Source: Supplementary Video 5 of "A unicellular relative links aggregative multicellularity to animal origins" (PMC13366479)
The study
The authors grow M. vibrans, a marine, free-living, bacteria-eating single-celled relative of animals, with bacteria. They study cultures in which cells gather into multicellular aggregates, asking how aggregates form, which genes are expressed and what cells might gain.

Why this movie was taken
It belongs to the part on the behaviour of cells in aggregating cultures. Cells were subcultured 1:5 into fresh medium in a culture flask and kept at room temperature for 2 days, then filmed with a Leica microscope and 40x objective, focused on cells around the edges of aggregates because aggregate cores are hard to image. The strain is not stated for this clip; it is probably Tong, grown with the food bacterium Thalassospira lucentensis. No fluorescent dye or genetic marker is described, so colours are not reporters. Single panel; white arrows and a printed label, fixed in place, mark cells picked by the authors. Printed clock (h:min:s) runs from 00:00:00 to 02:40:08. Scale bar 10 µm.

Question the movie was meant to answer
How do individual cells at the edge of an aggregate behave and interact with their neighbours over a few hours?

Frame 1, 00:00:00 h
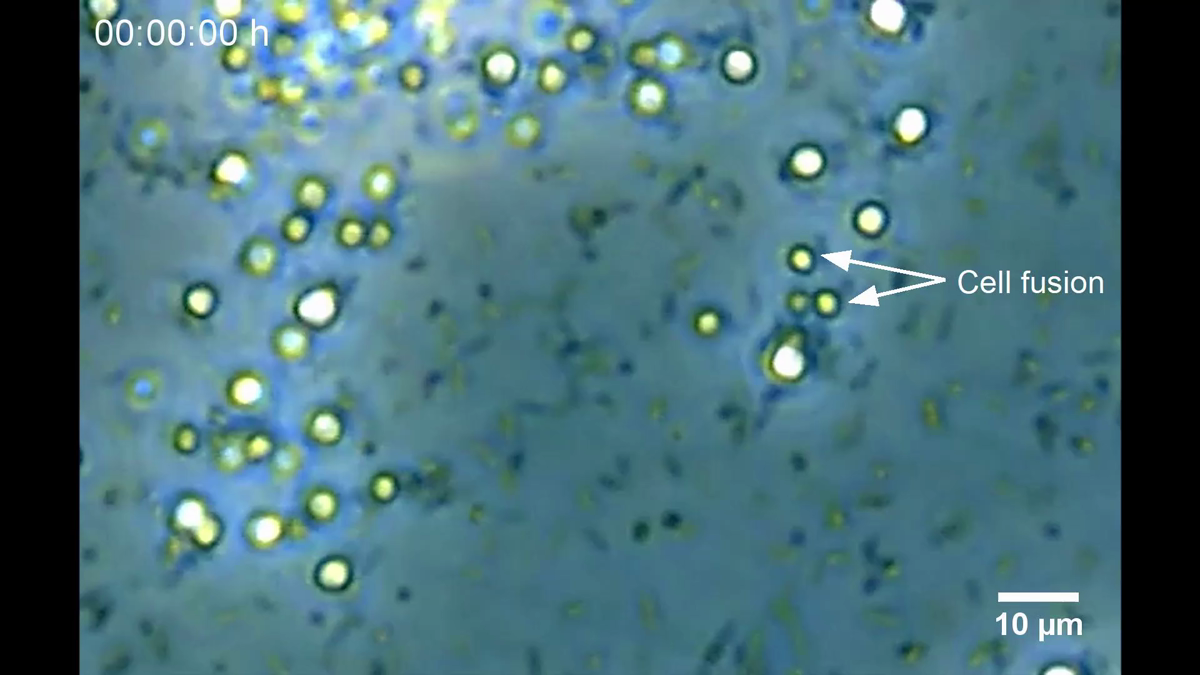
The system is a loose community of *Ministeria vibrans* cells living among the bacteria they eat. Each round cell is an independent phagotroph, known from other work to bear thin, actin-supported radial microvilli that contact surfaces, prey and neighbours, and in some cells a flagellum. These projections are not resolved here, though they probably help hold the aggregate together. Nothing is labelled, so contrast comes from refraction and focus and does not report gene expression.

At the start, a crowded, partly out-of-focus mass gives way to a fringe of separate cells, many spaced about a cell diameter or more apart, which would fit tethering by long projections rather than tight junction-like contact. The cells range from roughly 2 to 5 µm, which could reflect growth, recent division, feeding or earlier fusion. Small dark rods and specks between them are probably mostly bacteria, so food still seems available.

The movie asks whether edge cells merely touch and part, or divide, engulf one another or merge. The authors mark two small cells for "cell fusion", but these are still distinct bodies about 6 µm apart, with another small body beside the lower one. Showing fusion will require two tracked cells to become one lasting, larger body, rather than overlapping at different heights.

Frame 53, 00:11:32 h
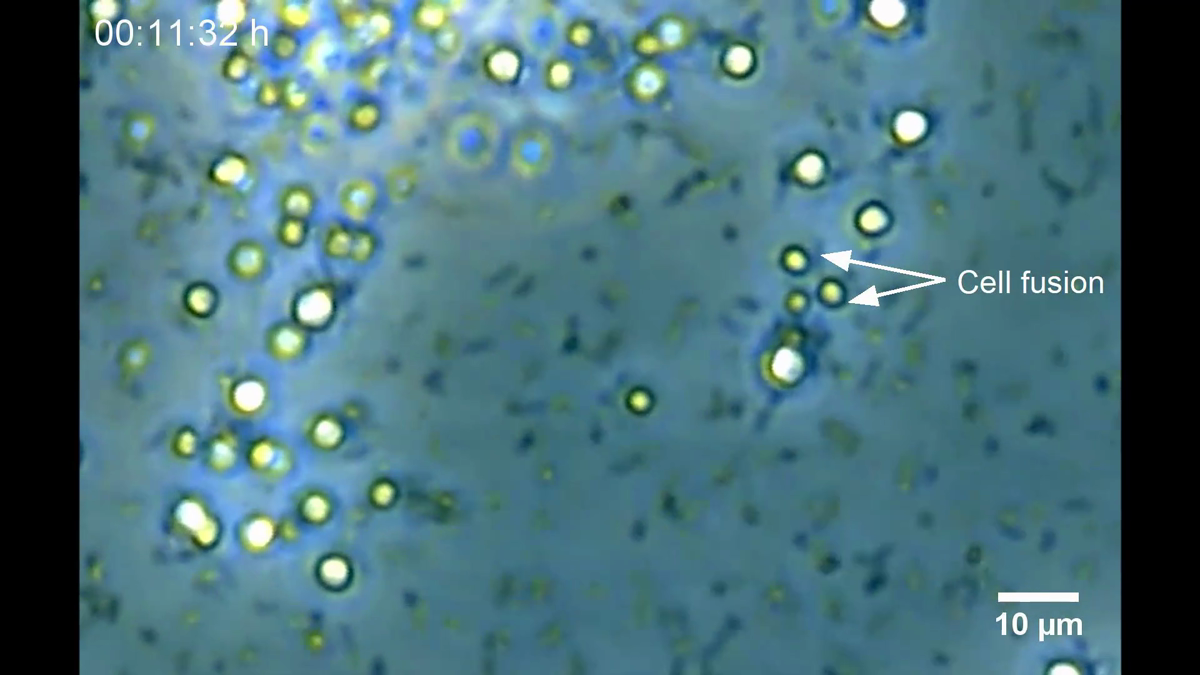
The edge community is holding its layout while a few cells slip loose within it, so attachment looks lasting for most cells but not fixed. Most fringe cells stay within a cell diameter or so of their starting places. In contrast, one small solitary cell between the two groups travels steadily outward, about 13 µm at roughly 1 µm/min. A second small, defocused cell leaves the neighbourhood of a larger one below the crowded mass and settles near the left-hand fringe. Because neighbours barely shift, stage drift cannot explain this; crawling or pulling on microvilli, flagellar activity, or weak local flow all could.

The pair marked for fusion has not merged: the cells remain about 6 µm apart, and the lower one has moved slightly away from its small companion. A pair in the left fringe has drawn closer and now appears to touch, but both outlines persist, so this is at most contact, possibly partial overlap in depth.

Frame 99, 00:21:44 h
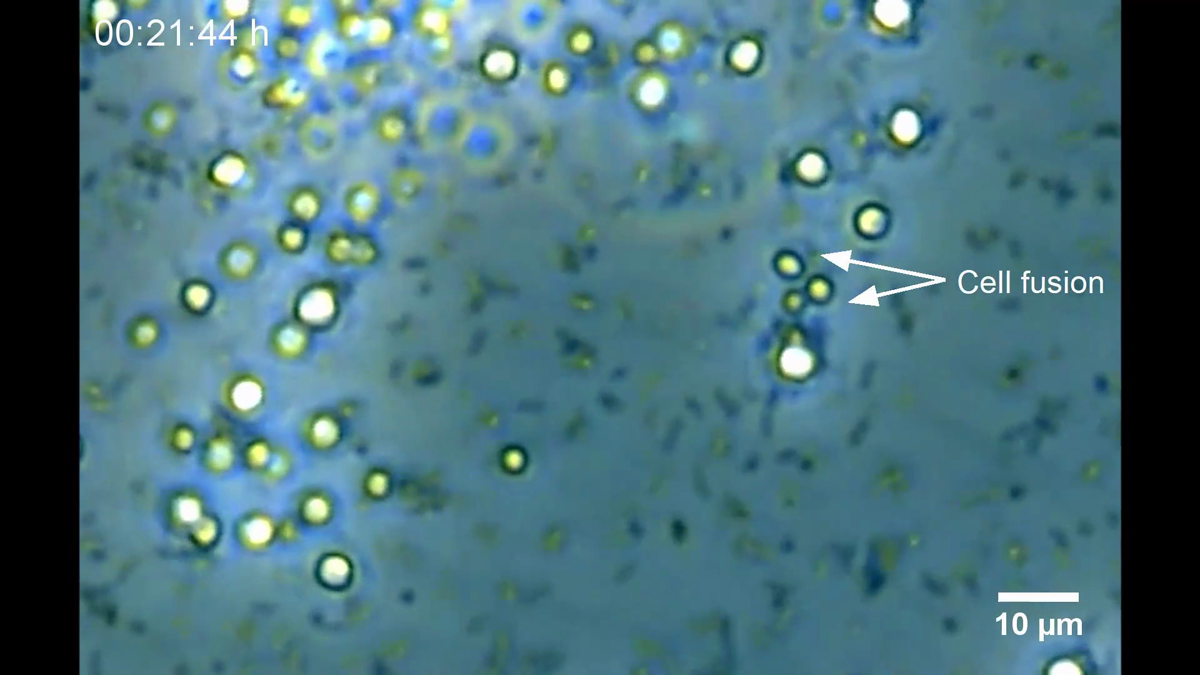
Contacts at the aggregate edge look reversible: cells draw together and separate while the overall arrangement holds. In the lower left fringe, a touching pair becomes almost one elongated body for several minutes, then separates into two distinct cells. That argues for contact or overlap in depth rather than fusion, and shows why a blended outline is weak evidence.

The cells marked for fusion are still separate, but their centres have closed from about 6 to 5 µm, mainly because the lower cell moved in. It also regained its small companion, reversing its earlier retreat. Shortening microvilli probably reel it in, although they are unresolved.

The solitary cell covers about 17 µm toward the left fringe, so "outward" now looks incomplete: it may be crossing between groups. It slows midway, then speeds to nearly 4 µm/min. Such uneven travel fits active movement, though variable flow remains possible. Two out-of-focus cells beneath the crowded mass also shift 4–6 µm toward it.

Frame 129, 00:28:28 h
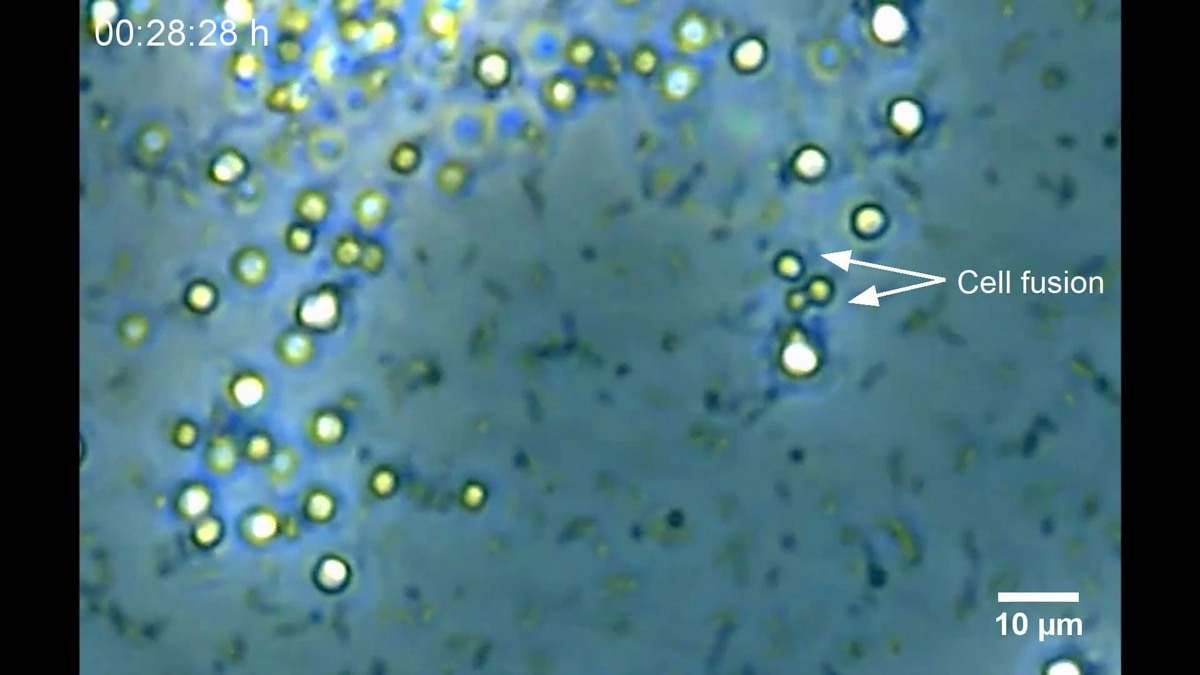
The edge stays tethered while its less firmly held members rearrange. Several out-of-focus cells along the underside of the crowded mass move roughly 3–6 µm, mostly in the same direction, while sharply focused neighbours stay nearly fixed. One of them also comes into clearer focus, so it has changed depth. Probably cells at another height are less anchored to the flask and are pulled along together by shared microvillar links, although slow flow at that level could do the same.

The solitary cell continues toward the left fringe at about 1 µm/min on average, closing the gap to the nearest cell from about 17 to 11 µm, then nearly stops over the last minute or two. This supports a stop-and-go crossing, but attachment is not yet visible.

In the left fringe, two close pairs part slightly and show clearer separate outlines, again reversible contact rather than fusion. The marked cells remain distinct, about 5 µm apart, with the small companion still beside the lower one; their approach has paused.

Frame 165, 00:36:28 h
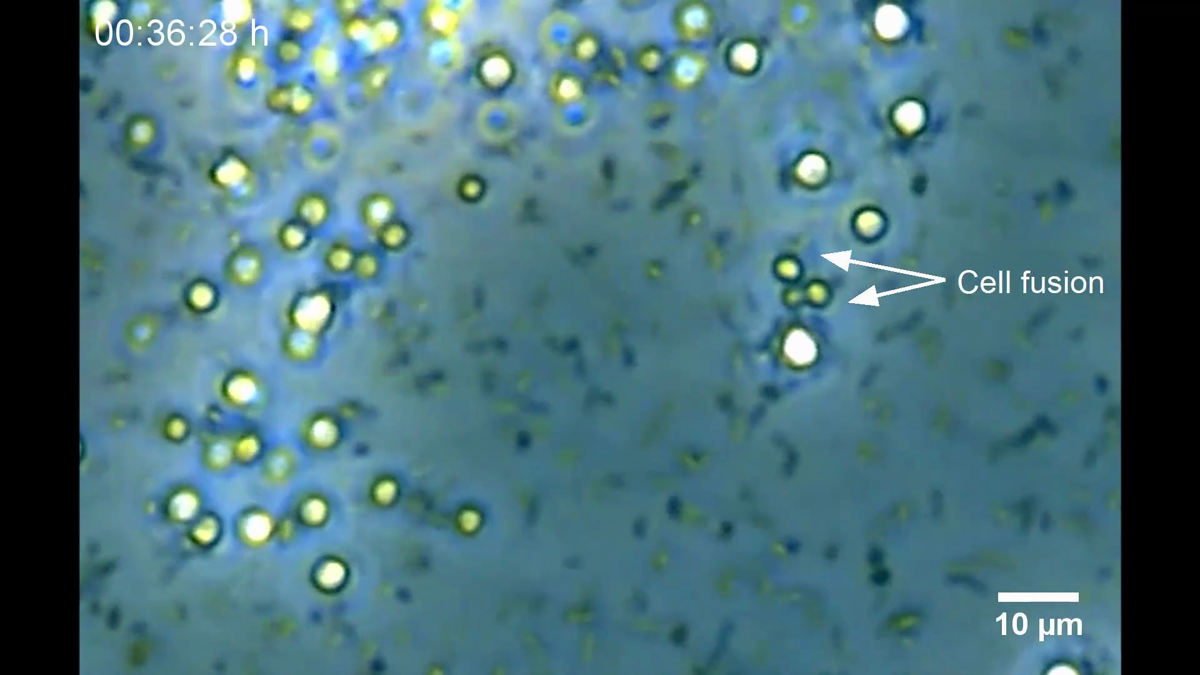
Cells at the edge are trading neighbours, and the split movements point to individual motility or tethering rather than one shared current. One small cell leaves the underside of the crowded mass and travels about 10 µm at a fairly steady 1.2 µm/min until it meets a cell of the left fringe. A nearby cell comes into sharp focus, probably sinking to this level, but ends only about 3 µm away, and a defocused cell beyond it shifts about 8 µm the opposite way. Uniform flow would not separate them like this. Microvilli that grip and shorten could, though they remain unresolved.

The solitary cell has stalled: it sidesteps about 3 µm and remains about 11 µm from the left fringe, so a completed crossing is not assured.

The marked cells are still about 5 µm apart. The small companion moves between them, narrowing its distance to the upper cell from about 4.5 to 3.4 µm, which makes it a possible participant in any merger. On the large cell below, a small dim body carried against its near side since the start blends into the cell's outline by about 00:33, leaving one pointed bright cell. It may have been drawn closer or taken in, but a turn or a change in depth could look the same.

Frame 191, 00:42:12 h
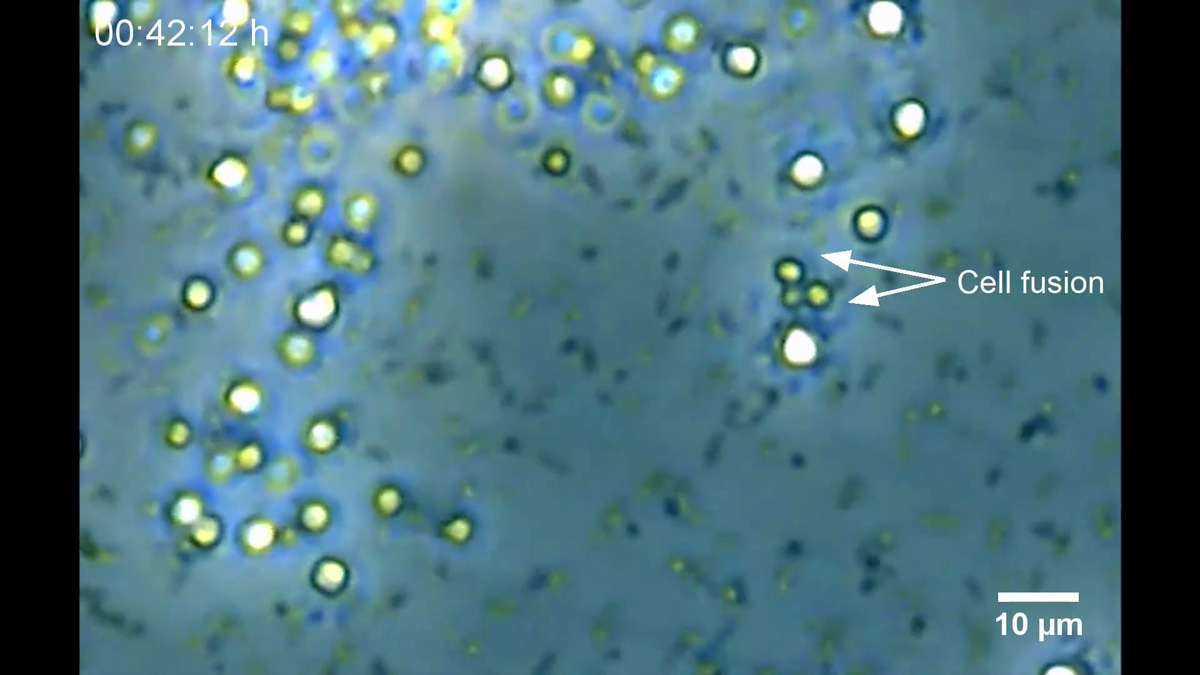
The solitary cell is settling at the edge of the left fringe, while two other loose cells sample neighbours without committing to them. The solitary cell lingers off the fringe's lower outer side, and its gap to the nearest fringe cell shortens from about 11 to 10 µm. A clump of dark rods, probably bacteria held beside that fringe cell since the start, lies between the two, so both may be gripping the same food or be linked through it by microvilli, though none is resolved.

The cell that had come into sharp focus beneath the crowded mass moves about 11 µm along the underside, at a fairly steady 2 µm/min, which looks like exploration or drifting in a changing local flow. The recent arrival touching a larger cell of the left fringe detaches within the first minute. It rounds its neighbour, pauses, then moves back toward the crowded mass, ending about 10 µm from where it started, so that contact was brief.

A close pair in the left fringe overlaps more in the last minute, but two bodies remain discernible. The marked cells and their companion barely change, suggesting a stable association without fusion.

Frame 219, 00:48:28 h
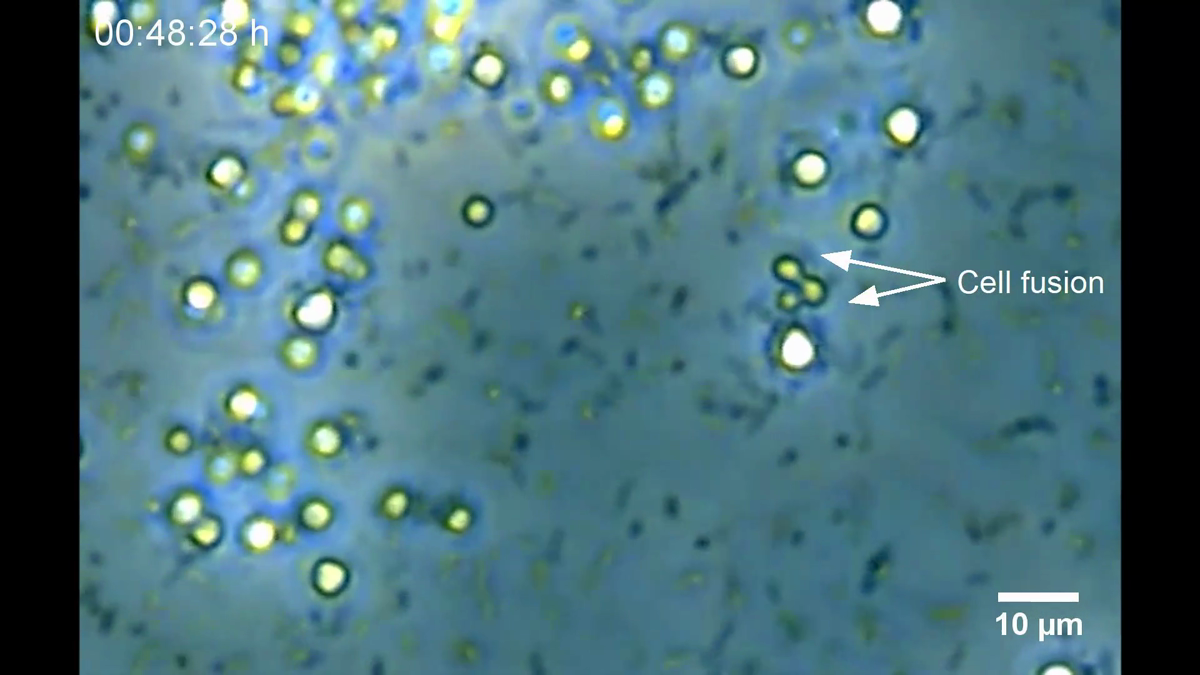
Two loose edge cells part ways: one rejoins the community and one leaves it. The cell running beneath the crowded mass travels about 8 µm further, at roughly 1.3 µm/min, to reach the underside. There it overlaps a defocused cell and loses its crisp outline, so it has probably changed height. This could be attachment, but overlap in depth looks the same. The small cell that had left the left fringe swings away from the mass, covers about 11 µm into the open gap, then slows. Their diverging paths fit individual motility better than one shared current.

The marked cells now approach further, from about 4.5 to 3.8 µm, mostly late in the interval as the lower cell moves in. A narrow continuous neck seems to join them, with the companion still against the lower cell. This is the closest candidate yet for membrane contact, but three bodies remain, so cytoplasmic fusion is unproven. The solitary cell and the clump-bearing fringe cell also keep closing, to about 8 µm, with the rods still between them.

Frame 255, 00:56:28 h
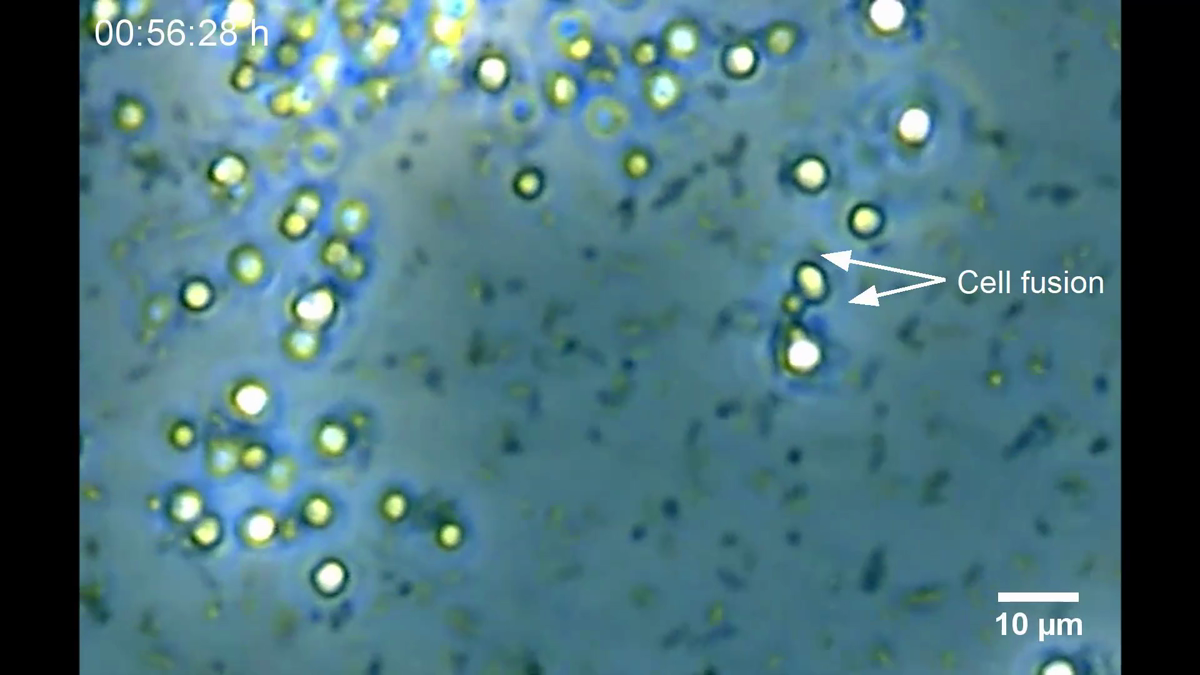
The two marked cells now appear to fuse, and the companion stays outside the merger. Their narrow neck widens within about a minute, the dumbbell becomes an even rod by about 00:51, and the rod shortens from roughly 7 µm to a plump ovoid about 5 µm long. This order fits membrane merger, an expanding cytoplasmic opening, then rounding as membrane and cortical tension pull the joined body toward a sphere. The partners were alike in size, and engulfment should leave one cell outlined inside the other, while overlap in depth would not readily give a widening neck, so fusion is the best reading, though cytoplasmic mixing and nuclear fate are unseen. Earlier separation argues against a late division stage, but sister cells rejoining is possible.

The large cell below shows its small dim body again from about 00:54, so that body had been hidden or held close rather than eaten.

The possible attachment beneath the crowded mass was brief: that cell emerges from the overlap, moves about 6 µm outward within three minutes, then stops. The other wanderer waits, then travels about 7 µm toward it, narrowing their gap from about 20 to 14 µm.

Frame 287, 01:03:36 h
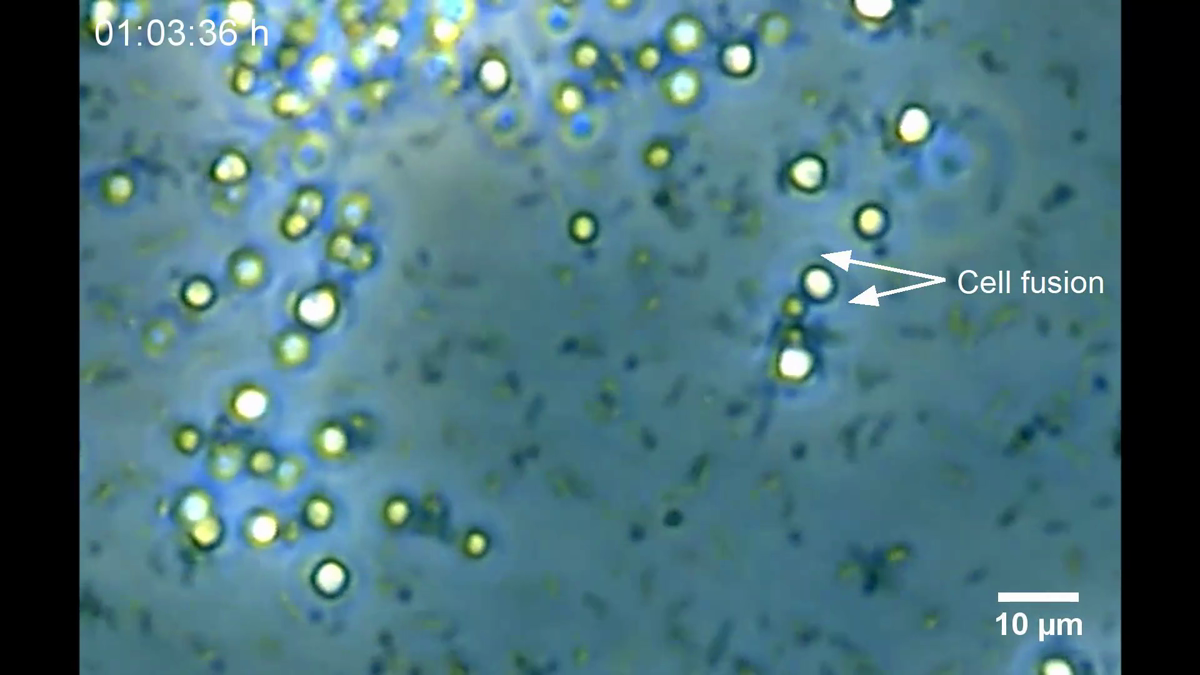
The joined cell finishes rounding and persists as one body, which strengthens the case for fusion. Its ovoid, about 5 µm long, is nearly round by about 01:01 and then becomes a compact sphere about 4.3 µm across with no internal outline or cleft. Each partner had been about 3.3 µm across, so the sphere holds roughly the volume of both, as a complete merger should. Cortical tension probably drives this rounding; it also looks brighter, as expected if it has thickened along the light path, though a focus change could contribute. Earlier contacts parted within minutes, whereas this body has not separated. The companion stays outside, slightly farther away (centres about 3.5 to 4.4 µm apart), so proximity alone does not trigger merger.

Other contacts remain negotiable. The solitary cell and the clump-bearing fringe cell reverse their approach, parting from about 8 to 10 µm, while a nearby pair comes to overlap but remains two bodies. The wanderer from the left fringe travels about 9 µm into the open gap at just over 1 µm/min; its distance from the other wanderer barely changes, so no meeting has followed.

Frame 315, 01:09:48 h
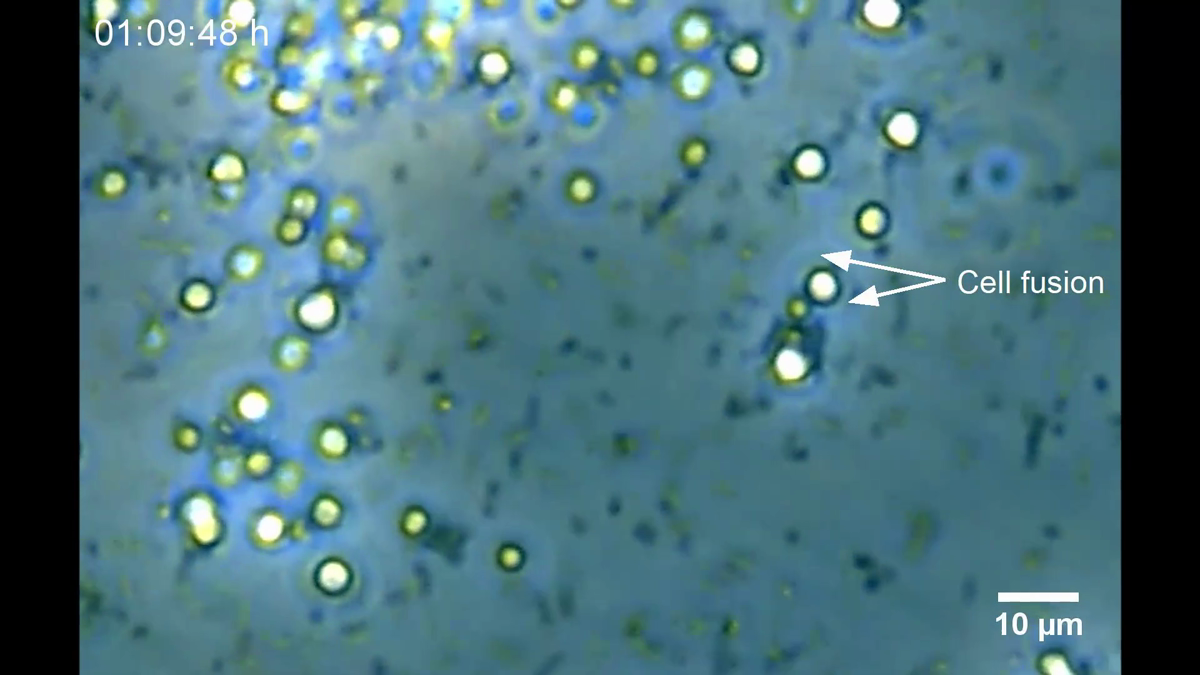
The fused cell is stable: it remains a single sphere about 4 µm across, with no cleft, and its companion stays outside, about 4 µm away. That fits a lasting merger, although neither cytoplasmic mixing nor nuclear fate can be seen.

Some edge cells are probably holding prey. Dark rods gather into a denser clump around the small dim body between the large cell and the companion. In the left fringe's lower outer part, the clump that one cell has kept since the start stays beside it as it moves about 2 µm. Microvilli could snag and retain bacteria this way, but they are unresolved, ingestion is not visible, and passive sticking is possible.

The solitary cell gives up its place beside that clump-bearing cell, moving about 5 µm outward and widening their gap to roughly 13 µm. The two wanderers also part, one turning toward the crowded mass while the other runs along its edge, each by about 5 µm. A nearby fringe pair overlaps more, but two parts remain discernible, so another fusion is not established.

